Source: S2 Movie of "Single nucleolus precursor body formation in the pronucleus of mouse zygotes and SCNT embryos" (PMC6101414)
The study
The authors work with mouse oocytes and one-cell embryos and ask what sets the size and number of nucleolus precursor bodies (NPBs), the transcriptionally inactive nucleoli of oocytes and zygotes. They change the amount of NPB material by micro-injection.

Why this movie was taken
It follows embryos made by somatic cell nuclear transfer (SCNT: a cumulus cell nucleus put into an enucleated metaphase II oocyte, then activated with strontium), in which the nucleus formed is called a pseudo-pronucleus. Top row: SCNT+Sham (control, injected with a little medium). Bottom row: SCNT+NPB (one extra NPB from a germinal vesicle-stage oocyte injected before SCNT). Left: fluorescence; right: the same fluorescence over transmitted light. Green, EGFP-NPM2 (nucleoplasmin 2, marks NPBs); red, H2B-mCherry (chromosomes); both from injected mRNA. Maximum projections of 51 planes 2 µm apart, every 2 min for about 10 h, starting just after activation. Clock in h:mm; scale bar 20 µm.

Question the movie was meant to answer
How do the number, size and arrangement of NPBs in the pseudo-pronucleus change over time, and does this differ between the two embryos?

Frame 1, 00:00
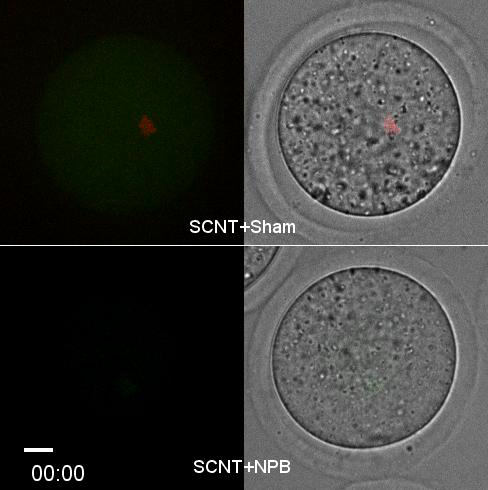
Each cell is a mouse egg whose own chromosomes have been replaced by a cumulus cell nucleus. In other SCNT work, metaphase II cytoplasm, with its high CDK1 activity, dissolves the donor envelope and condenses its chromatin. Strontium then sets off calcium oscillations that lead to cyclin B destruction, and as CDK1 activity falls an envelope re-forms around the chromatin as a pseudo-pronucleus. That nucleus imports maternal proteins, including NPM2, a histone chaperone, and NPBs assemble inside it from material stored in the egg. The experiment asks whether the amount of this material sets NPB number and size, by giving one egg an extra NPB's worth.

The sham embryo still appears to be before nuclear assembly: H2B marks one small, compact, irregular chromatin mass, while EGFP-NPM2 is spread through the whole cytoplasm, with no nucleus to concentrate it and no NPBs. In the SCNT+NPB embryo, NPM2 forms only a faint, diffuse patch, and H2B is not detectable. The patch may be an early nucleus starting to import NPM2, or NPM2 gathering on chromatin or injected material; this frame cannot decide. Neither egg has divided. Expression from injected mRNA varies, so the dimmer signal does not mean less NPB material.

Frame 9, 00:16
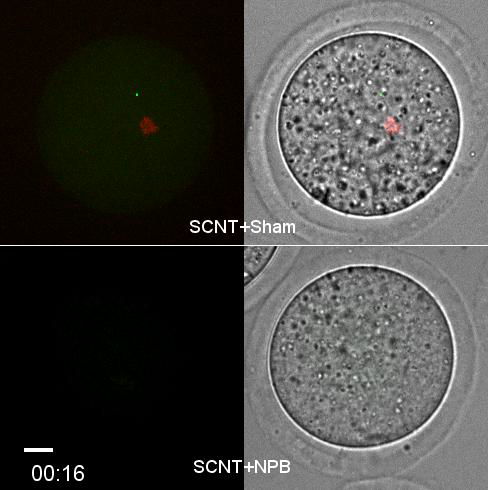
Both embryos still appear to be in the lag between activation and nuclear assembly. In the sham embryo, H2B still marks one compact, irregular chromatin mass that has neither spread nor clearly swollen, and EGFP-NPM2 remains throughout the cytoplasm with no enrichment around it. The chromatin is therefore probably still condensed, without a working envelope to import NPM2. In other activated mouse eggs, CDK1 activity has to fall before the envelope re-forms, and pronuclei take hours to appear, so this delay is expected. A single pinpoint signal now lies away from the chromatin; having only just appeared, it could be detector noise or a small particle, and does not establish an NPB.

In the SCNT+NPB embryo, the faint NPM2 patch dips to about half its starting level around 00:08 and is nearly back to it by 00:16, so there is no net loss and no net accumulation yet. At this very low signal the dip could come from focus or noise. It neither supports nor weakens the idea of a nucleus beginning import; only a sustained rise would.

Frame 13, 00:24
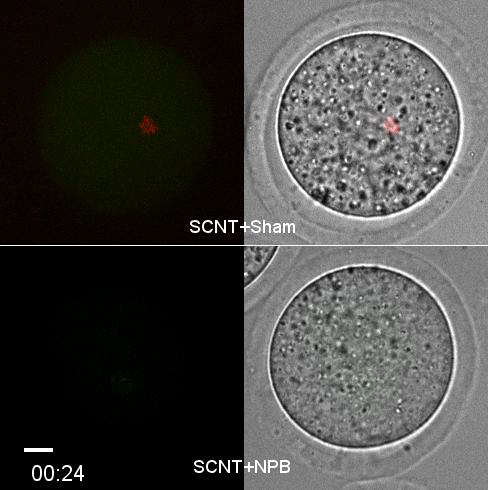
The sham embryo has not visibly moved toward nuclear assembly: H2B still marks the same compact, irregular chromatin mass, which blurs out at 00:18 and 00:22 when the egg loses focus and returns unchanged. EGFP-NPM2 stays spread through the cytoplasm without gathering on the chromatin, which therefore probably still lacks a working envelope. The pinpoint signal has gone, which argues against a stable NPB and fits noise or a passing particle.

In the SCNT+NPB embryo, NPM2 is starting to accumulate. The diffuse patch, roughly 15 µm across and in the same region, has about doubled in signal since 00:16 and now exceeds anything seen before, so this looks like more than fluctuation. Something is holding NPM2 there: a young pseudo-pronucleus beginning import, or chromatin or injected NPB material binding it. With no sharp border, H2B too weak to judge and no discrete NPBs, these cannot be separated yet. Continued brightening with a clear edge would favour import.

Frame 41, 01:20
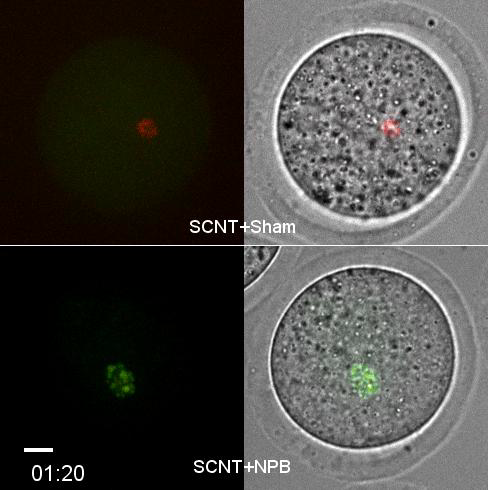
The SCNT+NPB embryo now appears to be building a pseudo-pronucleus and gathering NPB material inside it. NPM2 has risen steadily in the same patch, from barely detectable to a bright rounded cluster of many small foci. An envelope importing NPM2 is the likeliest explanation, although binding to chromatin cannot be excluded. Weak H2B signal now coincides with the brightest foci, relatively stronger there than in the cytoplasm, so tagged histone is probably collecting with the NPM2. The foci are probably young NPBs forming at many sites at once. No single dominant body stands out, so the injected NPB has probably dispersed and its material is being reused.

In the sham embryo, NPM2 stays cytoplasmic, so nuclear import is not yet evident. The chromatin first drew into a smoother, denser mass, brightest around 01:14. From 01:16 to 01:18 it grew larger and dimmer while the egg was still in focus, so it has probably begun to decondense; the much looser look at 01:20 also includes a focus shift. With one embryo each, the timing difference cannot be credited to the extra NPB.

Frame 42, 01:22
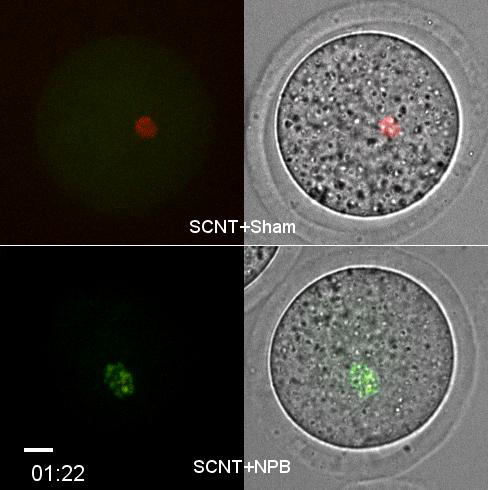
The sham embryo's chromatin is decondensing. Its egg is in focus again, yet the H2B mass has not gone back to its compact state: it is about 14 µm across at half its brightness, against about 11 µm at 01:14, and dimmer per area although its total signal is not lower. The loosest look at 01:20 was partly the focus shift, but the underlying spread is real. The same chromatin therefore occupies more space, as expected when condensation is released and an envelope begins to enclose a nucleus. NPM2 is still cytoplasmic with no enrichment on the chromatin, so import is not yet evident.

In the SCNT+NPB embryo, the NPM2 cluster persists at about the same size and brightness, still as many small foci with none dominant. Slight changes in their arrangement over two minutes could be small movements or rotation of the presumed nucleus, and do not show that young NPBs have fused.

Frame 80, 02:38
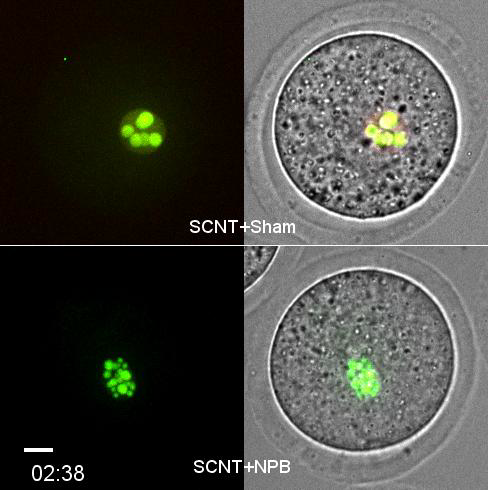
The sham embryo has now built a pseudo-pronucleus. Its rounded chromatin mass roughly doubles in diameter, and large bodies stand out in the H2B signal by 01:34. NPM2 first exceeds the cytoplasm across the whole nucleus around 01:40, concentrates in the bodies from about 01:52 and keeps climbing to 02:38 while the cytoplasmic signal fades, consistent with import through a working envelope followed by uptake into NPBs. At least five NPBs, the uppermost elongated, keep their arrangement while growing, so material seems to join existing bodies, with no clear fusion. H2B inside them may be free tagged histone held in NPBs, since DNA would not be expected to fill them.

In the SCNT+NPB embryo, NPM2 foci gradually become fewer, larger, rounder bodies, roughly fifteen, within a cluster that barely expands. Coalescence, or large bodies growing at small ones' expense, could explain this; at this crowding projection overlap hides individual mergers. Extra NPB material has so far accompanied more, smaller NPBs, but one embryo each cannot establish cause.

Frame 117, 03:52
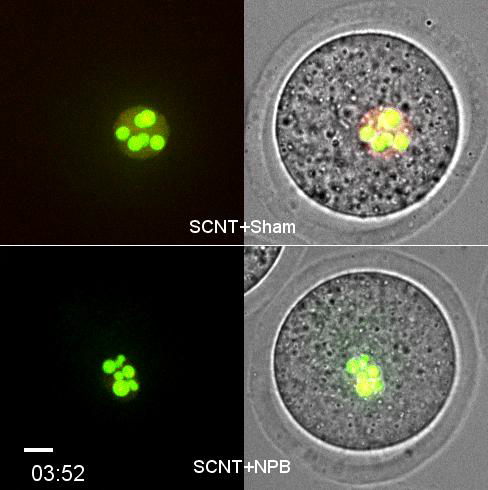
The SCNT+NPB embryo consolidates its NPB material by a series of fusions. About fifteen NPBs become about eight. Around 02:54–02:58 the largest body takes in a neighbour and grows from roughly 8 to 10.5 µm by the scale bar; a small body beside it is lost at 03:04–03:06 and another at 03:26–03:28. Between 03:46 and 03:48 two clearly separate bodies of about 8 and 6 µm become one of about 9 µm, close to what adding their volumes predicts, and it is round within two minutes. Slow transfer of dissolved material would not do this, so liquid-like coalescence is the main route, although slower exchange may also contribute. Faint H2B now appears around the lower NPBs, strengthening the case for a chromatin-containing pseudo-pronucleus.

The sham pseudo-pronucleus instead keeps expanding, by nearly a fifth in diameter, probably through continued import and chromatin decondensation. Its NPBs hold their relative positions and move apart slightly, without visible fusion. The uppermost body resolves into two overlapping ones, giving about six.

The "more, smaller NPBs" contrast was therefore temporary: numbers are now close and the largest sizes similar, though the SCNT+NPB bodies remain more tightly packed and uneven in size.

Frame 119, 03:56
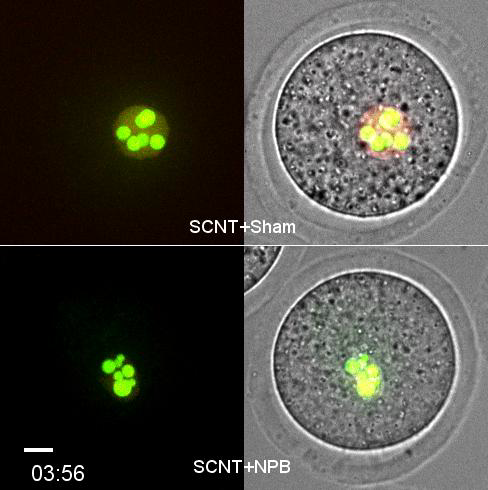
The SCNT+NPB embryo adds another small NPB to its largest one. At 03:52 two small overlapping bodies sit against the side of the largest NPB; at 03:54 one of them is gone and the largest has grown abruptly, from about 12 to 13 µm by the scale bar, roughly the volume of the lost body. The growth argues against one body simply moving in front of another, and fits liquid-like coalescence completed within two minutes. The second small body remains as a bump, touching the large one without merging with it. Contact in projection is therefore not enough for fusion. The other NPBs keep their places, and faint H2B still surrounds the lower ones.

In the sham embryo, the two overlapping upper NPBs keep nearly the same oval outline, with no sign of rounding into one, so I still count about six. The pseudo-pronucleus does not measurably expand in these four minutes. NPB change over minutes is confined to bodies already close together in the SCNT+NPB nucleus.

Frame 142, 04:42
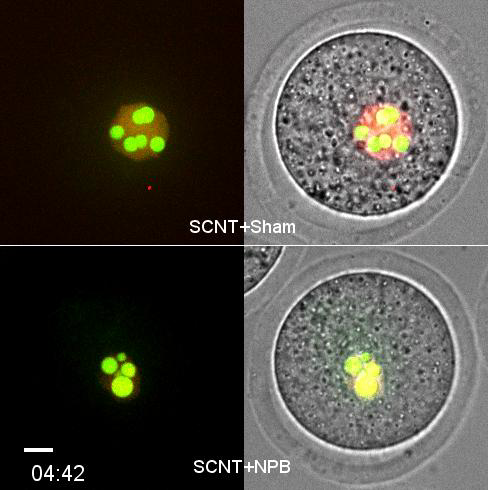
The SCNT+NPB embryo is merging its NPBs into fewer, larger ones. About seven bodies become four clear ones in two sudden steps. Between 04:18 and 04:20 a small body beside the upper NPB disappears as that NPB grows from about 10 to 11 µm by the scale bar, as adding their volumes predicts. Between 04:22 and 04:24 the bump on the largest NPB and the small central body are lost together, and the largest grows from about 13.5 to 15 µm, leaving one smooth, round body that stays round through 04:42. The two lost bodies could supply nearly all of that volume, so no extra source is needed. Such rapid rounding fits liquid-like material under surface tension. The near-simultaneous loss of both suggests that the first contact pulled the large body against the second, though two minutes between frames cannot show the order. H2B becomes clearer around the cluster, supporting continued protein import or accumulation.

The sham pseudo-pronucleus expands by about 7% in diameter, its H2B brightens, and its six or so NPBs spread without losing any. Its upper pair becomes more clearly two-lobed, so it is not fusing. Crowding in the smaller nucleus, as well as extra material, could explain the embryos' now opposite contrast.

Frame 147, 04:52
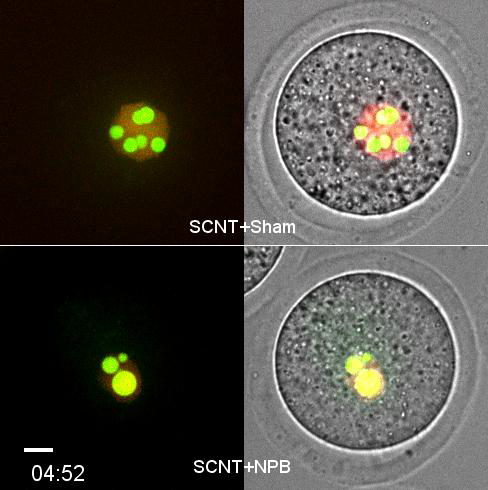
The SCNT+NPB embryo fuses two NPBs, the clearest coalescence so far. The largest NPB and its right-hand neighbour are still distinct, touching bodies at 04:48; by 04:50 only a pointed bump remains on the large one, and by 04:52 it is a single smooth sphere. It grows from about 15 to 17 µm across, roughly what adding the 10 µm neighbour's volume predicts, and its centre shifts toward where that neighbour lay. Slow transfer of dissolved material would not do this within about four minutes, and the two other NPBs keep their sizes. Surface tension probably drives the rounding of a liquid-like body once a barrier, perhaps chromatin, gives way; H2B now shows where the neighbour had been. Three clear NPBs remain.

The sham pseudo-pronucleus is essentially unchanged, with six or so NPBs. Its upper pair still shows two lobes, so closeness in projection does not guarantee fusion; chromatin may separate them, or they may lie at different depths.

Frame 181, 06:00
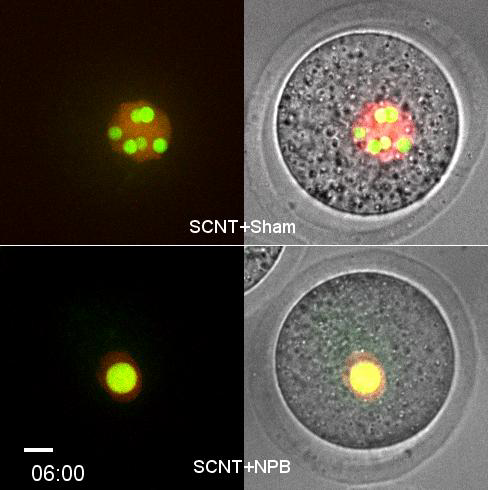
The SCNT+NPB embryo completes its consolidation, leaving one giant NPB. Between 05:18 and 05:20 the smallest body disappears as its neighbour enlarges, by about what its volume would add, so the two have probably fused. Between 05:30 and 05:32 that neighbour and the largest body become a single sphere about 20 µm across, close to what adding their volumes predicts. It is round within those two minutes and stays round to 06:00, as a liquid-like drop should. H2B now forms a continuous ring around it, so chromatin occupies a shell, in a nucleus that is less elongated than before the fusion.

The sham embryo keeps about six NPBs in the same arrangement, with its upper pair still two-lobed, while its pseudo-pronucleus widens only slightly. Expansion without fusion fits chromatin holding NPBs apart.

Rough diameters put the single NPB above the sham's combined NPB volume, perhaps by about half, consistent with extra material adding size rather than number. The signal is at its ceiling here, so the ratio is uncertain. The small nucleus may also have forced contacts, and with one embryo each the cause stays open.

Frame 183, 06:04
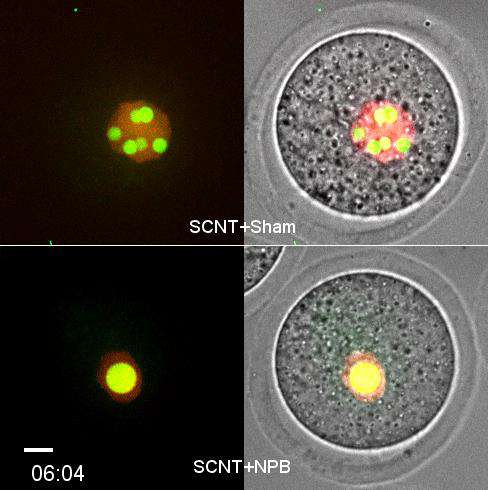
Neither embryo visibly changes its NPBs in these four minutes, and both arrangements look settled on this timescale. The SCNT+NPB embryo keeps one smooth, round NPB about 20 µm across. With no second body left to fuse with, further growth would have to come from dissolved material, probably too slowly to see here. Its slightly elongated pseudo-pronucleus stays the same size, with H2B still ringing the NPB. The ring looks marginally brighter, which could mean continued histone accumulation, but the difference is too small to count as an event.

The sham embryo keeps about six NPBs in the same places, and its upper pair remains two-lobed. The SCNT+NPB embryo's last clear fusions rounded up within minutes, so if this pair were in open contact and equally fluid, it should have merged by now. Intervening chromatin or different depths therefore remain the likelier explanations, although the projection cannot separate them.

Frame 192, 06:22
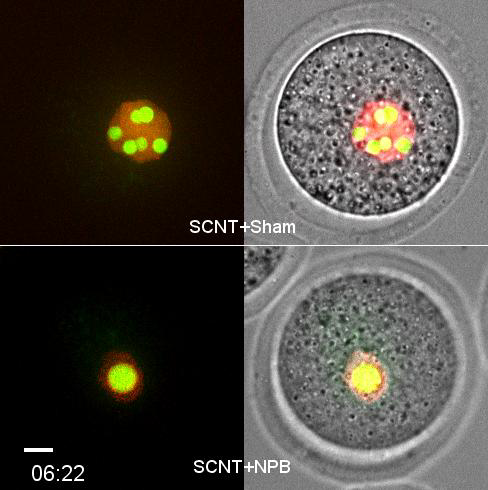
Both embryos hold their NPB arrangement through these 18 minutes, so the settled state seen at 06:04 persists. The SCNT+NPB embryo keeps one round NPB inside its H2B shell, unchanged to 06:20. At 06:22 the NPB looks smaller and grainier and the shell dimmer, but the whole egg loses focus in that same frame, so this is not evidence of NPB material dissolving or histone leaving. A single body that neither splits nor buds fits a cohesive, liquid-like drop that has reached its lowest surface area.

The sham embryo keeps six NPBs in place, and neither the upper pair nor the close lower pair fuses. Its pseudo-pronucleus does not measurably widen, so expansion has probably slowed, and chromatin may be holding the bodies apart.

One correction: by the scale bar these eggs would be about 125 µm across, against roughly 80 µm for typical mouse eggs, so my absolute NPB sizes may be too large; the size ratios still hold.

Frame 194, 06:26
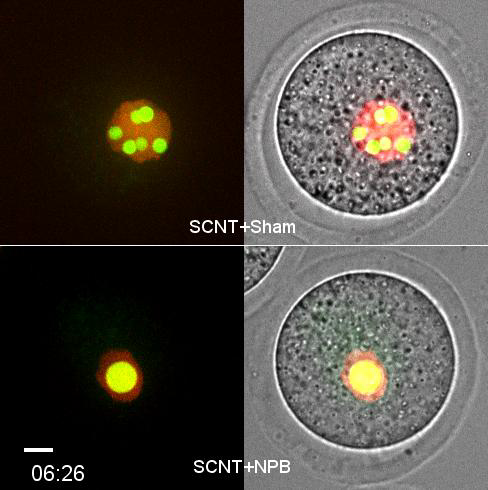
Neither embryo visibly changes its NPBs over these four minutes, so both arrangements remain settled. The SCNT+NPB embryo again shows one smooth, round NPB inside a clear H2B shell as soon as its focus returns at 06:24. That recovery within two minutes confirms that the smaller, grainier look at 06:22 was optical, because a drop that had really lost material would be unlikely to regain the same size and outline so quickly. The nucleus stays slightly elongated while the NPB within it stays round, which fits surface tension, rather than the shape of the envelope, setting the form of the NPB.

The sham embryo keeps six NPBs in the same places. Their brief dimming and apparent shift at 06:24 came with loss of focus in that egg and had reversed by 06:26. Its upper pair is still two-lobed and its lower pair still distinct, so whatever keeps them apart, probably intervening chromatin or different depths, still holds.

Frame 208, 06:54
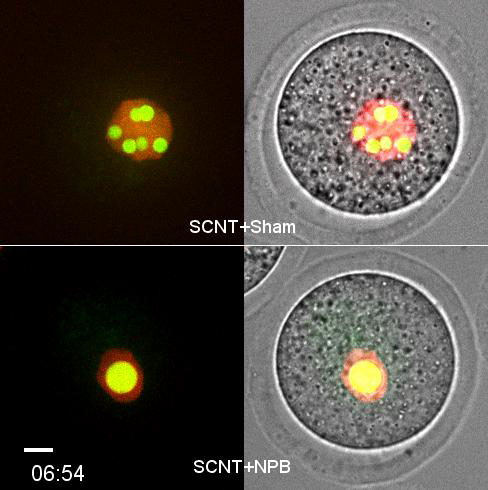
Both embryos stay in their settled state for another half hour, with no NPB fusing, splitting or appearing. The sham pseudo-pronucleus keeps six NPBs in almost the same places and barely changes in width. Its upper pair remains two-lobed, about three hours after the two bodies were first resolved, so whatever separates them is lasting.

The smaller sham NPBs also show no visible shrinkage beside their larger neighbours. Transfer of dissolved material from small to large bodies must therefore be slow here, if it happens at all. This indirectly supports coalescence as the main route by which the SCNT+NPB embryo reached a single body, although conditions in its smaller nucleus could differ.

That embryo's one NPB keeps its size and round outline inside the H2B shell, suggesting that gain and loss of NPB material are now roughly balanced. Both nuclei remain intact, with no sign of chromosome condensation or entry into mitosis.

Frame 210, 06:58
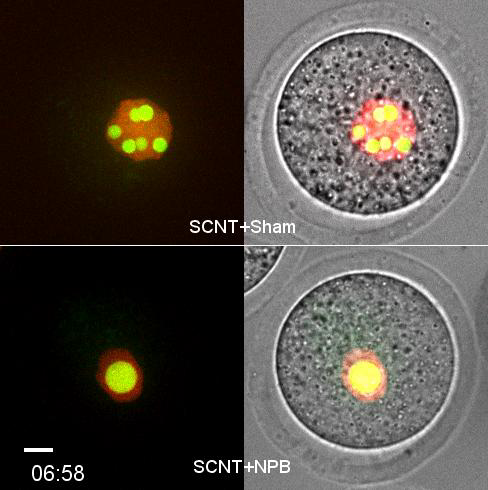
Neither embryo visibly changes its NPBs in these four minutes, so the settled state continues. The sham pseudo-pronucleus keeps six NPBs in the same places, with its upper pair still two-lobed and its close lower pair still distinct, and its width is unchanged. Its brief dimming at 06:56 affects the whole nucleus as the egg's focus shifts, and does not show NPM2 leaving the NPBs.

The SCNT+NPB embryo keeps one round NPB inside its H2B shell. The NPB looks slightly dimmer and grainier at 06:58, but its outline and size hold, and this egg has shown the same look before with a focus change, so it is not evidence of dissolving material. Both nuclei keep their outlines, and H2B stays spread through the sham nucleus and around the single NPB, without condensing into chromosomes, so the embryos probably remain in interphase.

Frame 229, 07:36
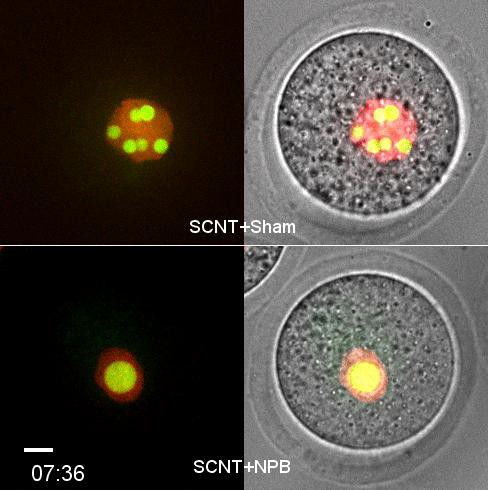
Both embryos keep their settled NPB arrangement for another 38 minutes: six bodies in the sham pseudo-pronucleus and one in the SCNT+NPB embryo, with no fusion, splitting or new body. The sham upper pair remains two-lobed and perhaps slightly more separated, the opposite of what slow coalescence would produce. The lower pair also stays distinct, so chromatin or a difference in depth probably still keeps these bodies apart.

Both nuclei may be widening by a few percent, while the single NPB in the SCNT+NPB embryo keeps its diameter and its H2B shell looks marginally broader. If real, this would fit slow continued import into the nucleoplasm and chromatin, with little further NPB growth, but it is close to measurement error. The single NPB stays bright through 07:30 and looks dimmer and grainier only at 07:36, when imaging conditions shift again, so I do not read this as dissolution. H2B shows no condensation into chromosomes, so both embryos probably remain in interphase.

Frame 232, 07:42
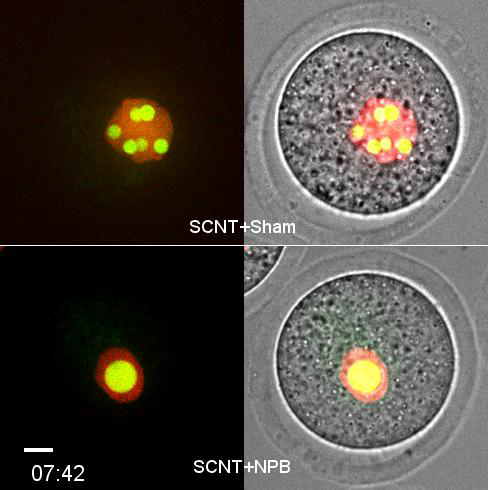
Both embryos keep their settled NPB arrangement over these six minutes: six bodies in the sham pseudo-pronucleus and one large, round body in the SCNT+NPB embryo. That single NPB is bright and smooth again with an unchanged outline, which confirms that its grainier look at 07:36 was not dissolution. H2B still forms a shell around it.

In the sham embryo, the NPB at the edge of the nucleus loses nearly half its NPM2 signal at 07:40, when that egg's focus shifts, then returns at 07:42 in the same place and size. Material leaving and reassembling this exactly within two minutes is unlikely; more probably this NPB lies at a different depth from the others. The upper pair stays bright, but its signal is near the ceiling, so that says little about depth. Its geometry says more: the two centres are only about 7 µm apart in projection although their radii add up to nearly 12 µm, so two unfused round bodies must lie at different depths. They could still touch along that oblique line, so chromatin between them may also be needed to keep them apart.

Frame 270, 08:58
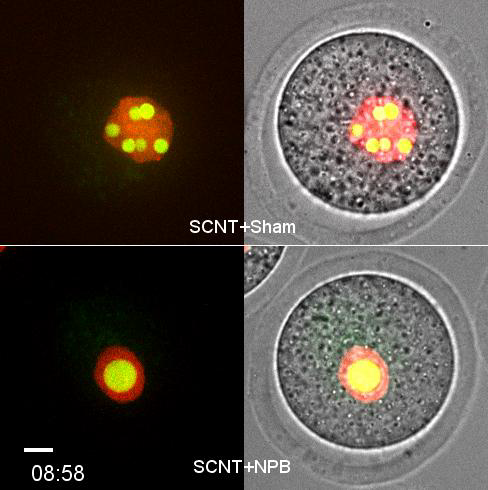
Both pseudo-pronuclei keep their settled NPB arrangement for another 76 minutes, but their nuclear volume is probably still creeping upward. Each nucleus is about 3–4% wider than at 07:42. In the SCNT+NPB embryo the single NPB changes by little more than measurement error, so most of the gain lies in the surrounding H2B shell. This strengthens the tentative reading at 07:36: slow import and chromatin loosening seem to continue after NPB growth has nearly stopped. The NPB looks somewhat grainier by the end, but its size and outline hold, so bleaching or focus is likelier than loss of material.

The sham embryo's six NPBs may spread very slightly as its nucleus widens, as bodies embedded in chromatin would. Its upper pair remains two-lobed, now about five hours after it was first resolved. Neither nucleus shows chromosome condensation, so both embryos probably remain in interphase.

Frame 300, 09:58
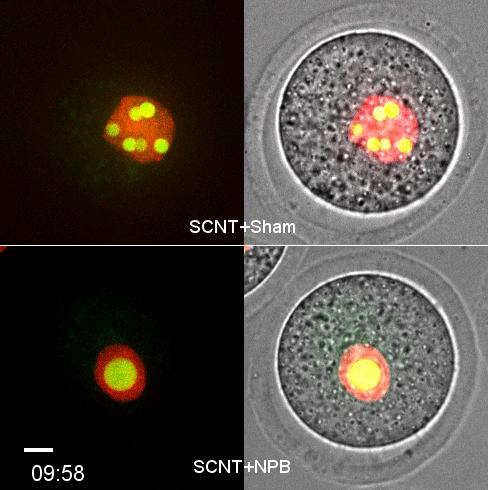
Both embryos end the recording in the same settled state: six NPBs in the sham pseudo-pronucleus and one in the SCNT+NPB embryo, with no fusion, splitting or new body in this last hour. The sham upper pair is still two-lobed about six hours after it was resolved, and its centres now appear farther apart, so the separation is lasting, probably through intervening chromatin and a difference in depth. Both nuclei may widen by 1–2%, close to measurement error, while the single NPB keeps its diameter, so import has probably nearly levelled off. H2B remains uncondensed, so neither embryo appears to have entered mitosis.

The single NPB is about 22–23 µm by the scale bar and holds roughly one and a half to two times the combined sham NPB volume. The range is wide because small errors in the diameters of six small bodies are cubed. An excess of this order fits one extra NPB's worth of material, so NPB material probably sets total NPB volume, but it is not proof of an exact doubling. The final number seems to depend on coalescence too, perhaps favoured by crowding in the smaller nucleus; one embryo each cannot prove either.

